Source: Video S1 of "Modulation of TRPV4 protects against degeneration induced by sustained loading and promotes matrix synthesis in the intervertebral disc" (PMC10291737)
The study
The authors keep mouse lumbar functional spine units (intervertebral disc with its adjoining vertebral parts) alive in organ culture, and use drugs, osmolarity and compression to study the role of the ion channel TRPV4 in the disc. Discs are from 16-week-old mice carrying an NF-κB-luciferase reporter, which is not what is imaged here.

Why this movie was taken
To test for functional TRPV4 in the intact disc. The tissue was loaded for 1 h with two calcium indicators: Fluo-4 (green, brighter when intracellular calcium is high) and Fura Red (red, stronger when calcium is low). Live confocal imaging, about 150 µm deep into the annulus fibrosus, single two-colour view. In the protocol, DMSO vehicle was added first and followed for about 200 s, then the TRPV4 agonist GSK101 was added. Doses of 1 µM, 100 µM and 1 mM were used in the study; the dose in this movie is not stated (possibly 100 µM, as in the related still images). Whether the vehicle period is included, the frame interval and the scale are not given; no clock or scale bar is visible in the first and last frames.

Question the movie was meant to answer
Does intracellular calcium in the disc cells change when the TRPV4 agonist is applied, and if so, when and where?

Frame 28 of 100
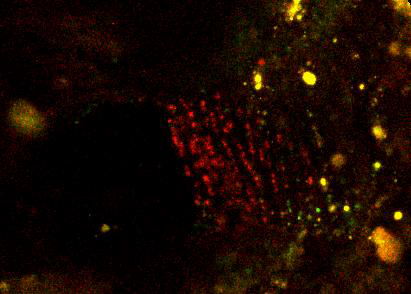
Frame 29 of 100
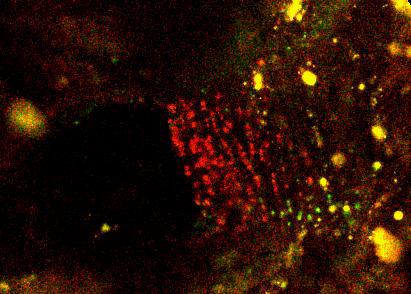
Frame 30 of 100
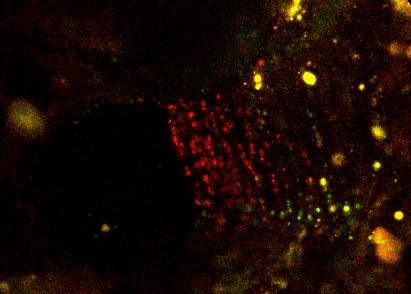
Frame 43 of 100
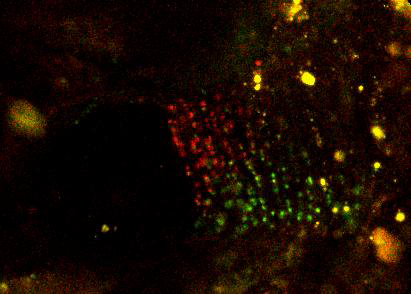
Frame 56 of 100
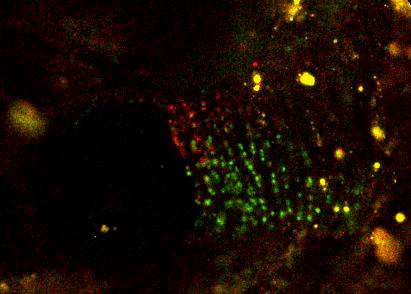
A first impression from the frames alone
Calcium rises as one directional front that decelerates, and later-reached cells switch more slowly. Frames show Fura Red loss with Fluo-4 gain beginning at one outer corner. The change reaches about half the cells by 43 and about four in five by 56, then takes until about 100 to finish at the far tip. Individual switches also lengthen, from about 4 frames in the first responders to about 10 or more in later ones. A diffusing agonist should slow and blunt with distance, whereas a self-renewing cell-to-cell relay should keep a steadier pace. If that inference holds, the cells report drug penetration through intact annulus, and response delay cannot be read as channel kinetics. Graded TRPV4 sensitivity could give part of the same pattern.

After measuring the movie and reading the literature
Disc cells reached later respond more slowly
In one mouse spinal disc given a TRPV4-activating drug, calcium rises as an ordered front, and 34 of the 35 late-reached cells take longer to switch than every one of the nine first responders, which fits slow drug entry but does not prove it.

What cannot be shown comes first. This is one disc in one plane, with no tracer, antagonist or relay blocker, so the cause of the front is inferred. The distance test proposed by the first reader does not decide: linear and squared laws tie once the source position is free, and deceleration, split by position, has overlapping intervals.

What is seen is clear. Annulus cells are flat in both colours until the specimen jumps at frames 21-22, probably the drug addition (inference). Lower outer cells then turn green, and an ordered front reaches the upper inner corner. Of 136 spots, 91 gave usable fits; position explains about 92% of the variance in their half-times.

Later cells also switch more slowly. The slowest of nine first responders takes 12.2 frames for its 10-90% rise; 34 of 35 cells reached after frame 51 take longer, typically 23-26 frames. A fit-free measure agrees, a constant-width control shows no trend, and the result survives looser and stricter selection. But the widening levels off: there is no trend within cells after frame 38-51 or after 51. Simple diffusion predicts a constant ratio of width to arrival time; the measured ratio falls from 1.07 to 0.52. Fura Red falls first in 51 of 53 cells, but the lag does not grow significantly.

Slow drug entry remains the best reading, about 70%. It fits fast first responders, slower later ones, the higher dose acting faster in Figure 2D, and an estimated pace near 1 um/s against 9-23 um/s for astrocyte relays. A plateau in widths and falling amplitude among late cells leave room for graded sensitivity or a relay. Entry route is open: timing is about twice as steep along the rows as inward (CI of ratio 1.3-3.7), although a direct regional comparison is only a trend, and Figure 1A suggests a sagittal plane and possibly a cut unit, while the Methods passages read mention no cut. Entry in depth would make in-plane distance the wrong axis, and 'intact annulus' is not secure.

The source already says the signal moves from outer annulus inward and that GSK101 'gradually perfuses'. It does not report single-cell rise times in the passages read, and its 'radially inward' is incomplete. Slowing, agonist-driven calcium waves are known in plants. The result is therefore an ordinary kind of effect, useful as a caution: neither delay nor the averaged curve in Figure 2D should be read as channel kinetics.

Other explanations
1. Graded TRPV4 or dye sensitivity, drug more uniform: about 12%. For: two width classes fit a fast outer-lower group and a slower rest; amplitude falls among late cells (after 51: rho -0.40, p=0.016; last bin 45 v 75-94). Against: the gradient is steeper along the rows than from outer to inner. Not excluded.
2. Regenerative relay between cells: about 9%. For: linear timing fits as well; plateau of widths after the start is what a steady relay could give; deceleration weak. Against: slow estimated pace; no neighbour correlation beyond the smooth trend (-0.03 at 8-15 px; -0.32 below 8 px from 21 pairs); dose changes pace. No blocker tested.
3. Geometry: drug entering in depth from a tilted, cut or exposed face; a form of slow entry, but then in-plane distance is the wrong axis and neither deceleration nor direction is interpretable. Included in the 70%, untestable in one plane.
4. Fitting, focus or neighbour mixing: about 6%. Realistic mixing (4-8 px) gives at most 7.6-12.3 frames; a 12 px blur gives 16, below the 23-26 seen, but out-of-focus mixing in depth was not simulated.
5. Addition itself (movement, DMSO, osmolarity): about 3%. Response begins 2-5 frames after the specimen moves; the DMSO control is reported as data not shown.

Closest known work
Nearest: PMC10291737, the source (opened passages, Figures 1-2, supplement): same movie, spread and gradual perfusion stated. Left as new: longer rises in later cells, and steeper timing along rows than inward. 
PMC9586480 (opened passages): plant calcium waves that slow with time, attributed to diffusion/bulk flow of a channel agonist, with tracer and genetics; same logic, other organism and endogenous ligand; no per-cell widening seen in passages read. 
PMC5640625 (opened passages): astrocyte waves, 22.6 um/s near and 9.3 um/s far, the far part by passive ATP diffusion; other cells, faster. 
PMC6692577 (opened passages): same agonist (20 nM) in artery endothelium, slow persistent rise plus waves within and between cells; shows TRPV4 can drive a relay, but no drug front. 
PMC7109185 (opened passages): contrast agents in equine discs, analysis assumes entry from disc faces dominates over radial; no cells or calcium. 
PMC7799379 (opened passages): GSK101 in chondrocytes and cartilage explants; no tissue front in passages read.

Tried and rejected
Distance-squared v linear: undecided, so the first reader's proposed test does not discriminate here. Constant width/arrival ratio: rejected (slope 0.63; plateau). Growing dye lag: not significant, withdrawn. Significant deceleration: not established when split by position. Noise/fitting as cause of the widening: rejected by the constant-width control. Neighbour synchrony: none at 8-60 px; negative value under 8 px from 21 pairs not interpreted. Selection effect: trend survives looser and stricter cell sets. Frame interval: unsettled, plateau and half-rise suggest about 10 s, the 300 s still resembles frames 42-46. Ten searches found no paper with this per-cell widening in disc.

